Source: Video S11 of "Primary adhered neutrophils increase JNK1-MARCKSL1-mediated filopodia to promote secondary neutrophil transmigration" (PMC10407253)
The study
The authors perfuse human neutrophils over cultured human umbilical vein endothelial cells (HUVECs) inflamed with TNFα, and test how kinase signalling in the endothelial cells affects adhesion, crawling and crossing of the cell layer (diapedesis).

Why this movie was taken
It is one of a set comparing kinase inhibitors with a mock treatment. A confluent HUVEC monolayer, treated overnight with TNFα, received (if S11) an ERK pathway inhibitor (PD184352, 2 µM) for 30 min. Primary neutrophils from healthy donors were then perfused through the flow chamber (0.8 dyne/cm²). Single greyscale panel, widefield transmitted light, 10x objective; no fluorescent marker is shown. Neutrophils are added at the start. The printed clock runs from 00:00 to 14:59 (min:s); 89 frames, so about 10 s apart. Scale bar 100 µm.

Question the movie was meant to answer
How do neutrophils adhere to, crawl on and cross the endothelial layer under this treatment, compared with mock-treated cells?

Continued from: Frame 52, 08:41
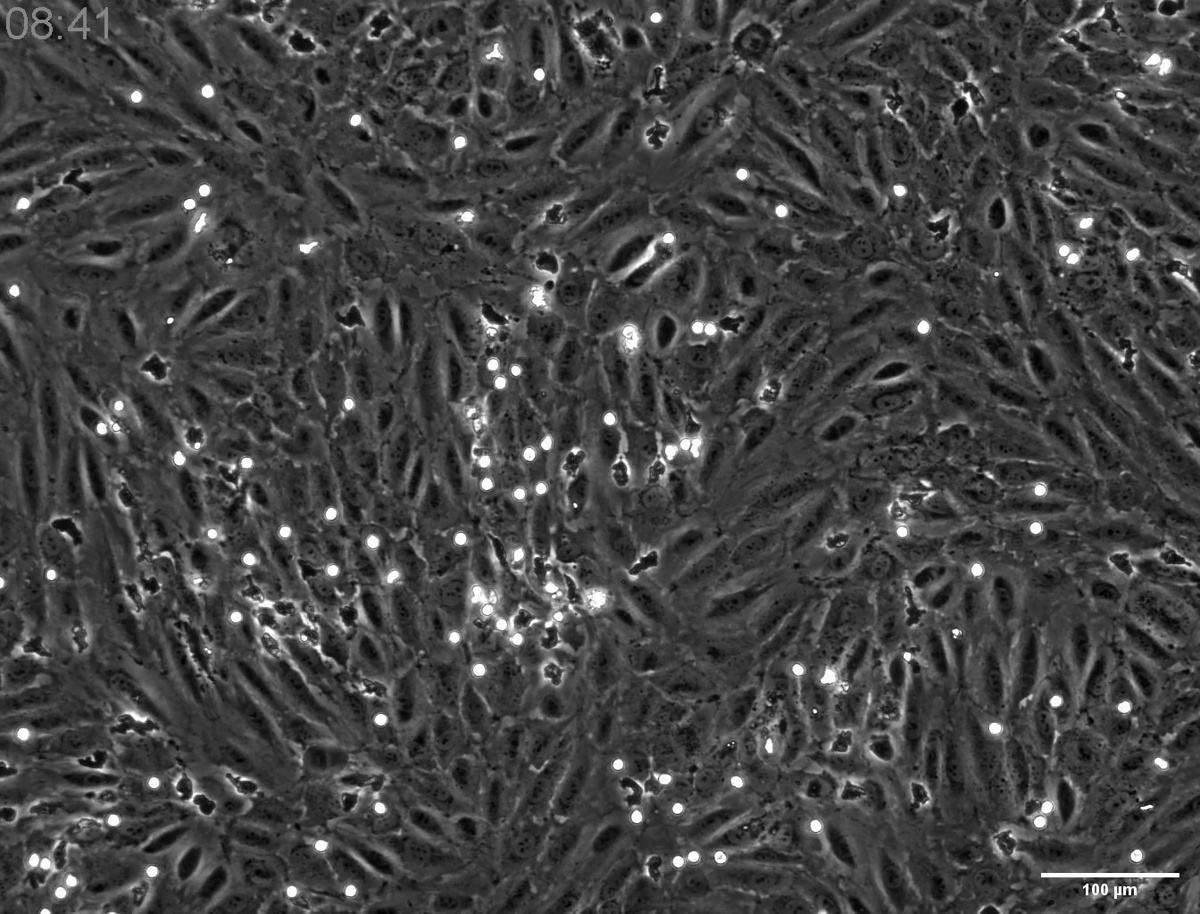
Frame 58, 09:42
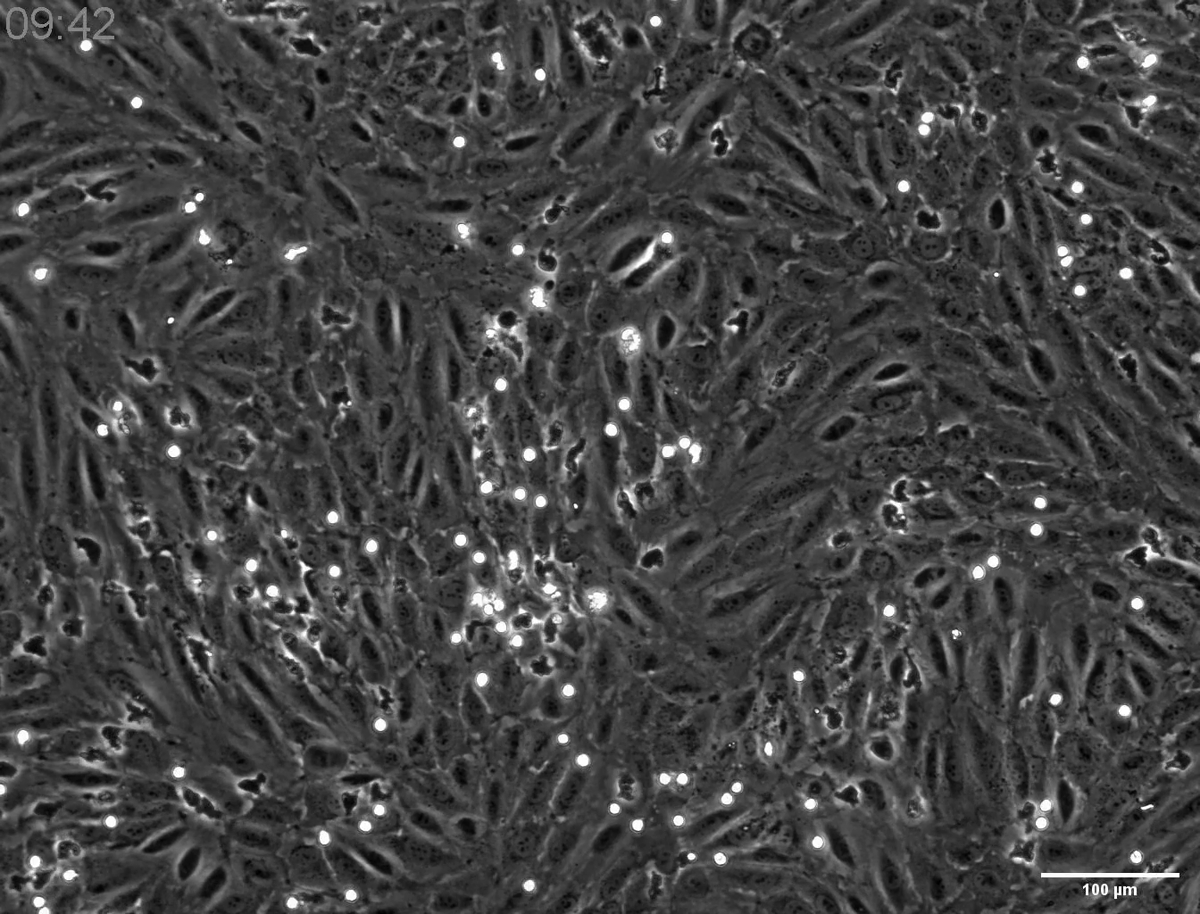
Crossing still roughly keeps pace with resupply, and the inflamed endothelium remains confluent. At the right, where two patches of bright remnants lay at 08:41, a neutrophil still round at 08:51 shrinks by 09:01, breaks into bright spots by 09:11 and is dark by 09:22. Several dark, lobed bodies are now packed there, another case of neighbours crossing at one site, perhaps through loosened junctions. Lower down, an already irregular neutrophil loses most of its brightness within 10 s.

One activated cell now clearly crawls on the surface. At the far left, a bright, flattened neutrophil drifts sideways and slightly downstream until 09:01, then turns and gains about 19 µm against the flow by 09:42, roughly 0.5 µm/s. Drag cannot do that, so actin- and integrin-driven traction must; in other flow assays about half of long neutrophil tracks on inflamed endothelium run upstream, and this needs endothelial ICAM-2 (PMC10503216). The dark cell with the long process advances about 25 µm, and its dark neighbour converges on it, consistent with crawling beneath the layer.

Others stay arrested: one round neutrophil holds for the full minute while partners touch it and leave, and several central-left cells remain unspread, so activation is still uneven.

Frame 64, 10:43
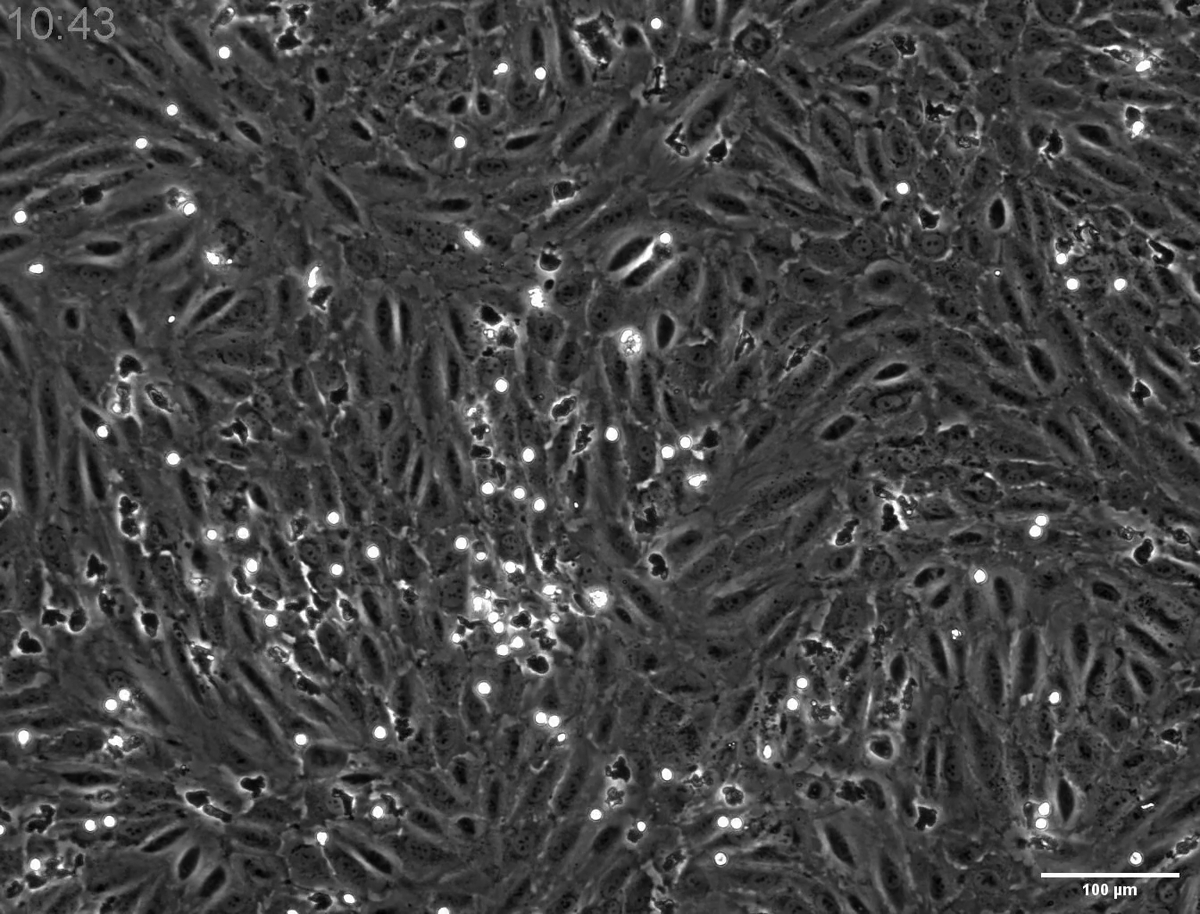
Crossing and detachment are together outpacing recruitment again, so the neutrophil load continues to shift from above the endothelium to beneath it. Fewer round, bright cells remain than at 09:42, while dark, lobed ones have become denser at the lower left and in a patch at the upper right, where some neutrophils had long stayed round.

Crossing times vary more than earlier notes implied. In the lower centre, one neutrophil has shrunk by 09:52, keeps a small bright remnant until about 10:13, and is dark and lobed by 10:33–10:43. A tighter opening, or slow release of its rear, could explain the delay. Two neighbours to its left hold until about 10:13–10:23, then shrink. New bright cells settle beside both by 10:43, so capture continues at crossing sites.

Surface crawling continues at the far left: the upstream-moving neutrophil gains about 18 µm more against the flow by about 10:20, then gives back about 15 µm downstream by 10:43, so its traction only just exceeds the drag. At the upper left, another elongated, still-bright neutrophil moves about 25 µm downstream, mostly after 10:13, which could be crawling or slipping. Several central-left cells remain round and unmoved. The layer stays confluent, with no lasting gaps at this resolution.

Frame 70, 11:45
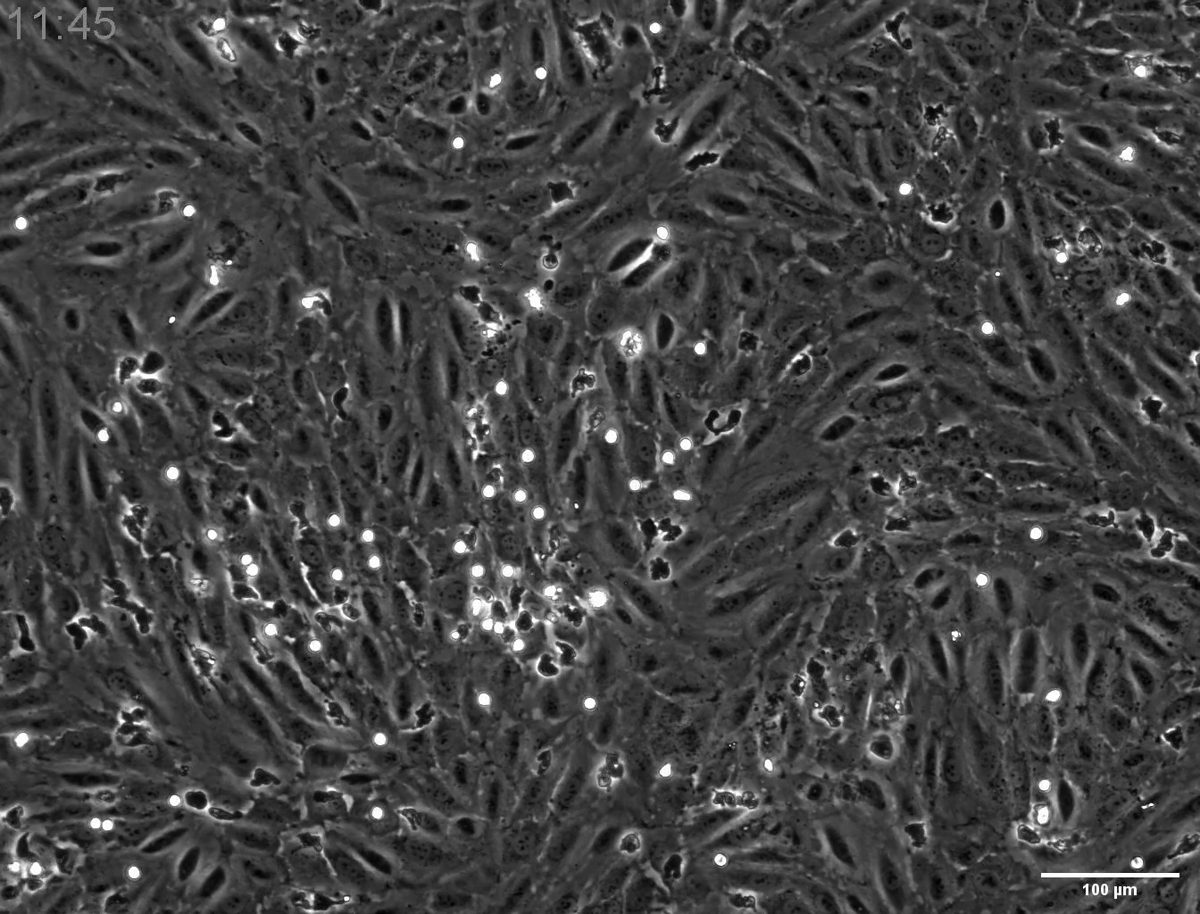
The balance has tipped further toward clearance from the surface: roughly a sixth fewer round neutrophils sit above the endothelium than at 10:43, through both crossing and release. At the lower left, two adjacent round cells leave within 10 s, while an irregular, already flattened neighbour stays, loses its brightness by about 11:14 and joins a dark, lobed group, probably beneath the layer. More dark bodies also border the central crowd.

New contacts are often brief. A row of three round cells seen at 11:14 is gone by 11:24, and another cell speeds up to about 3 µm/s, as loosely tethered rolling would.

Below the layer, probable crawling continues. At the left, a compact dark neutrophil stretches to about 30–35 µm, though a second cell may contribute, and at the upper left several dark cells converge.

Two central-left neutrophils stay put, but one beside them creeps about 6 µm without spreading, so its bonds are slipping. The endothelium remains confluent.

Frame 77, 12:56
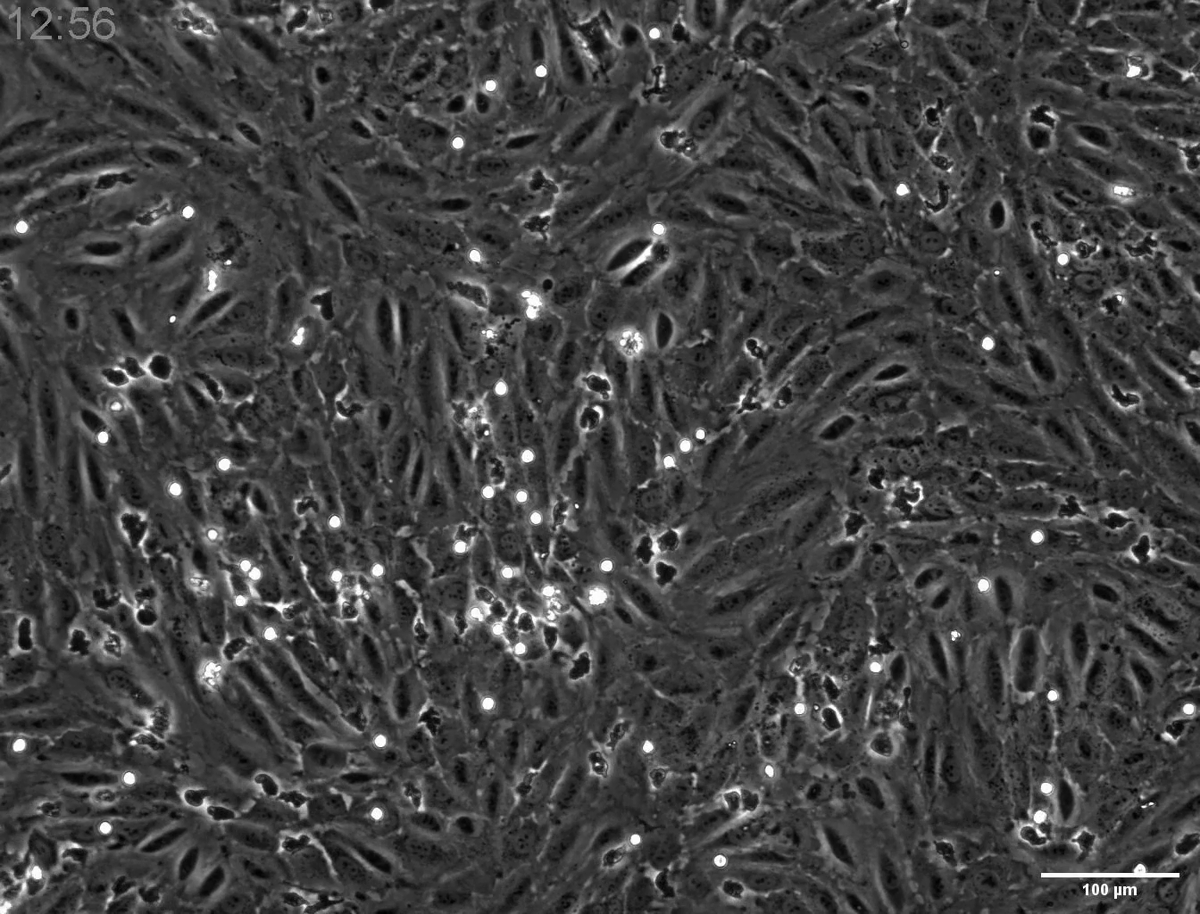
The surface is being cleared slowly while neutrophils keep crossing and moving beneath the endothelium. The round, bright population falls only slightly, because new arrivals partly offset crossing and release. At the upper right, an arrested neutrophil is still round and bright at 12:36, has a dark lobe beside it at 12:46 and is a small bright remnant on a dark, lobed body by 12:56, so crossing again takes about 20–30 s.

At the lower right of the central crowd, where two dark neutrophils lie together, one shifts about 10 µm across the flow axis, consistent with active crawling under the HUVECs. Near the granular body above, a faint, spread patch becomes a compact dark cell by 12:46, probably a thinly flattened neutrophil pulling in its edges.

On the surface, behaviour remains mixed. One central-left neutrophil moves roughly 25 µm in 10 s and is then gone, as failed rolling would look. At the upper right, a flattened, bright cell travels a similar distance over 70 s, slow enough for crawling, though it moves downstream. Several central-column neutrophils remain round and fixed, so arrest alone still does not trigger prompt crossing. The endothelium stays confluent.

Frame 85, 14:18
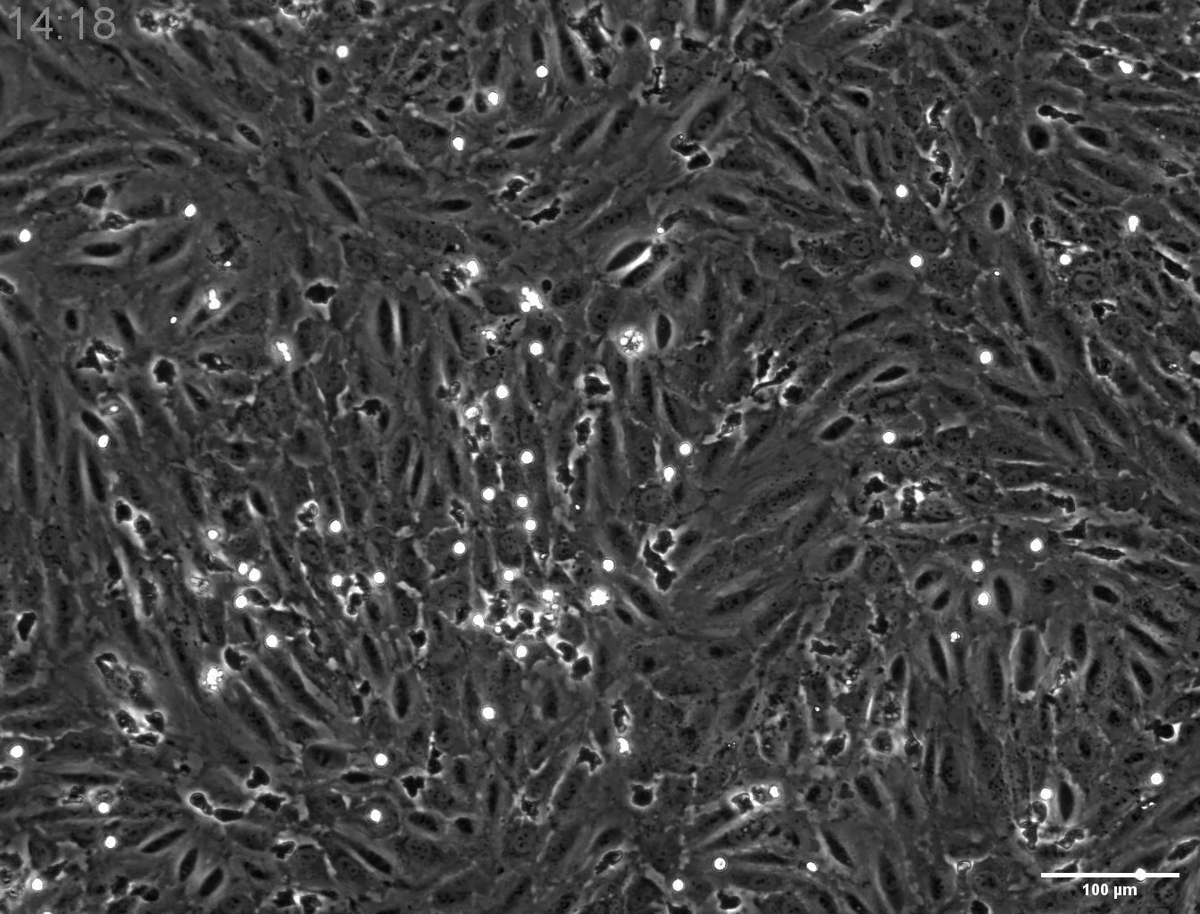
The surface is now close to a steady state, with fresh neutrophils landing about as fast as round ones leave, so the bright population changes only slightly. Crossing still supplies part of that loss. Toward the lower right, a neutrophil that is round until 13:27 shrinks by 13:37 and is a dark, lobed body by 13:47; about 60 µm below it, another shrinks over the same 30 s and turns dark beside cells already beneath the layer.

Firm arrest also remains reversible: one central-left neutrophil leaves within 10 s, and another holds until 13:37, then is gone by 13:47. At the upper right, an arrival creeps 15–20 µm downstream over about 50 s beside a fixed neighbour, as very slow rolling or slipping bonds would allow.

Surface crawling is seen again at the upper left. A bright, elongated neutrophil is displaced about 25 µm downstream by 13:06, then regains roughly 15 µm against the flow by 14:18, presumably by actin- and integrin-driven traction. A substituted cell at the first step is possible.

Below the layer, a dark neutrophil moves about 15 µm across the flow, extending a process. Several central-column neutrophils remain round and fixed, and the endothelium stays confluent.

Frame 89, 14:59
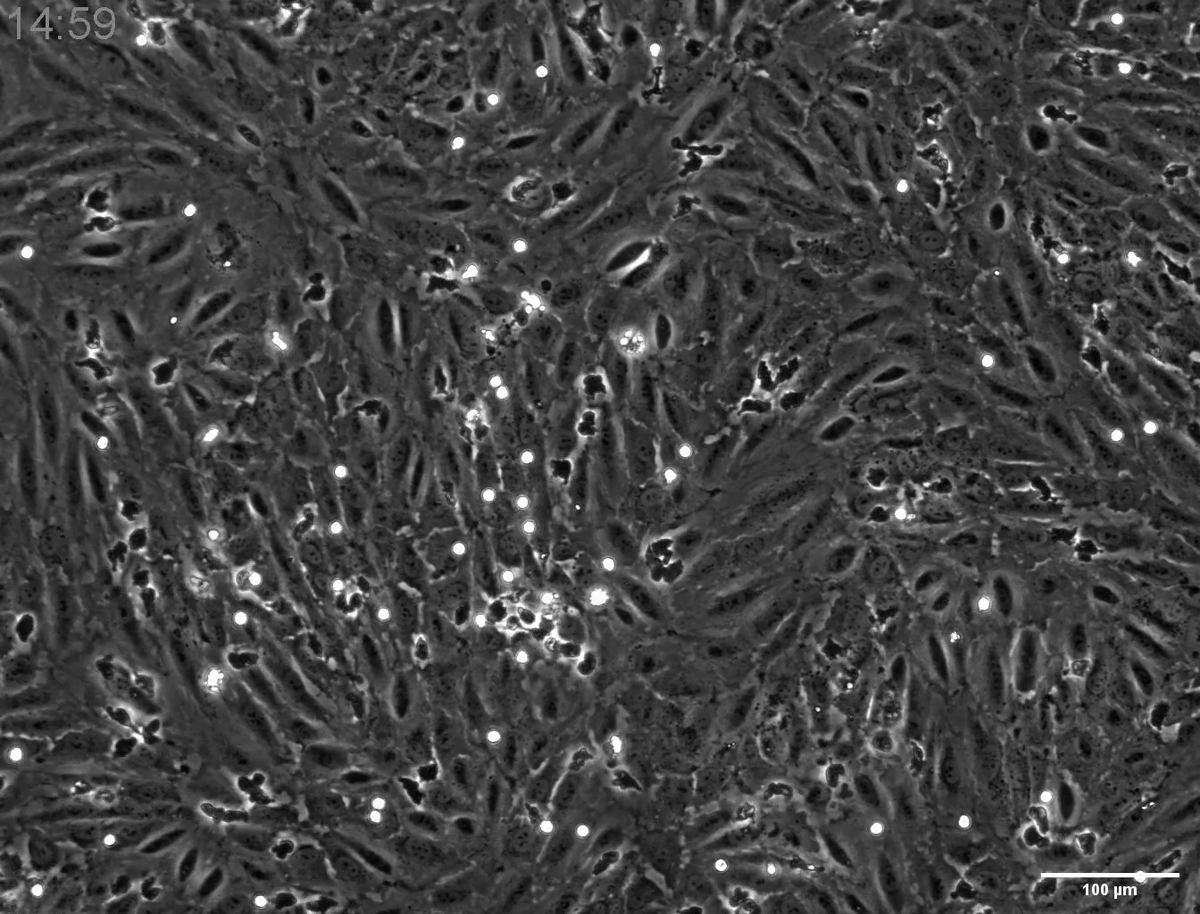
At the end of the recording, all stages still run side by side: weakly held neutrophils are swept off, a few cross, and many crawl beneath a still-confluent endothelium. In the left-centre group, one of two touching round cells loses its bright body by 14:38 and leaves a pale-bordered, flattened body beside its unmoved partner, probably another crossing or its start.

Flattening does not guarantee grip. At the upper left, one elongated, bright neutrophil slips about 95 µm downstream in 40 s, fastest at the end and too fast for crawling, while another nearby edges about 7 µm upstream. A round cell below them creeps downstream, speeds up and is gone by 14:59. Yet a newcomer settles beside a fixed central-column cell and holds for 20 s.

Right of that column, stretched dark neutrophils become compact and separate, consistent with crawling under the layer. If ERK signalling was blocked, capture, arrest and probable crossing all still occurred; whether their rates changed needs the mock movie.

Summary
TNFα-inflamed endothelium captures neutrophils from flow, and the activated cells then arrest, change shape and cross. The adhesion molecules are unlabelled, so selectin, β2-integrin and ICAM-1 roles come from other work. The HUVEC layer started confluent, with no clear population of attached neutrophils (00:00). Fast cells passed from 01:42, and dozens had attached by 02:43. Many were held only briefly, with rolling, detachment and loose clustering alongside firm arrest. The attached population peaked at about 200 near 04:25. From 04:05–04:35, round, bright neutrophils became dark and lobed nearly in place, probably passing beneath the endothelium, and by about 05:57 they did so at many sites. Several took 20–30 s, others up to about 50 s. Round cells on the surface fell to about half their peak by 07:39 and then more slowly, while dark cells accumulated (09:42, 14:59). Some dark cells moved across the flow axis, as crawling beneath the layer would. The endothelium showed no lasting gaps at this resolution, so openings were probably small and brief.

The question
This movie answers it partly. It shows attachment (02:43, 03:24), conversion to dark cells that is probably diapedesis (04:05–04:35, 05:27–05:57, 13:27–13:47), and accumulation of those cells. Surface crawling is rarer but real: one flattened, bright neutrophil gained about 37 µm against the flow between 09:01 and about 10:20, which drag cannot produce; many other displacements fit rolling or slipping. Flattening on top cannot be excluded for individual dark cells. If this is S11, MEK–ERK inhibition did not abolish adhesion or probable crossing. In the movie that should be the mock, attachment is not greater (about 170 bright cells above background at peak, against about 215 here) and dark cells accumulate as well. These are single fields with different cell appearance, so rates still need replicate donors, scored crossings and confirmation of the treatment and ERK blockade. In other work with lymphocytes, endothelial JNK was the main kinase helping diapedesis, with ERK needed only in some endothelia (PMC5421301).

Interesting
1. Neighbouring neutrophils often crossed at the same site, sometimes within tens of seconds (06:48, 09:22). Locally loosened junctions or ICAM-1-rich patches could explain this; such hotspots are known from other work (PMC10503216). Confidence is moderate, because arrest was clustered too, and some cells touched a crossing site and rolled on (07:39–07:50). Imaging labelled VE-cadherin and ICAM-1, and comparing crossing positions with randomised arrest positions, would test it.

2. About two dozen neutrophils attached by 05:30 were still round at the end, while neighbours crossed. Most had slid slowly downstream, by up to about 37 µm over many minutes, so their bonds slipped without releasing. Weak activation or an unfavourable endothelial site could cause this. Confidence is high for the behaviour; an occasional substitution between frames is possible. Tracking labelled neutrophils with calcium or integrin-activation reporters would separate the causes.

3. Neutrophils repeatedly gathered around granular bodies that were present before they arrived, especially in the central crowd. These may be dying endothelial cells that snag neutrophils or expose ligand. Confidence is low to moderate. Annexin V or caspase labelling, with inert beads as a flow control, would test this.

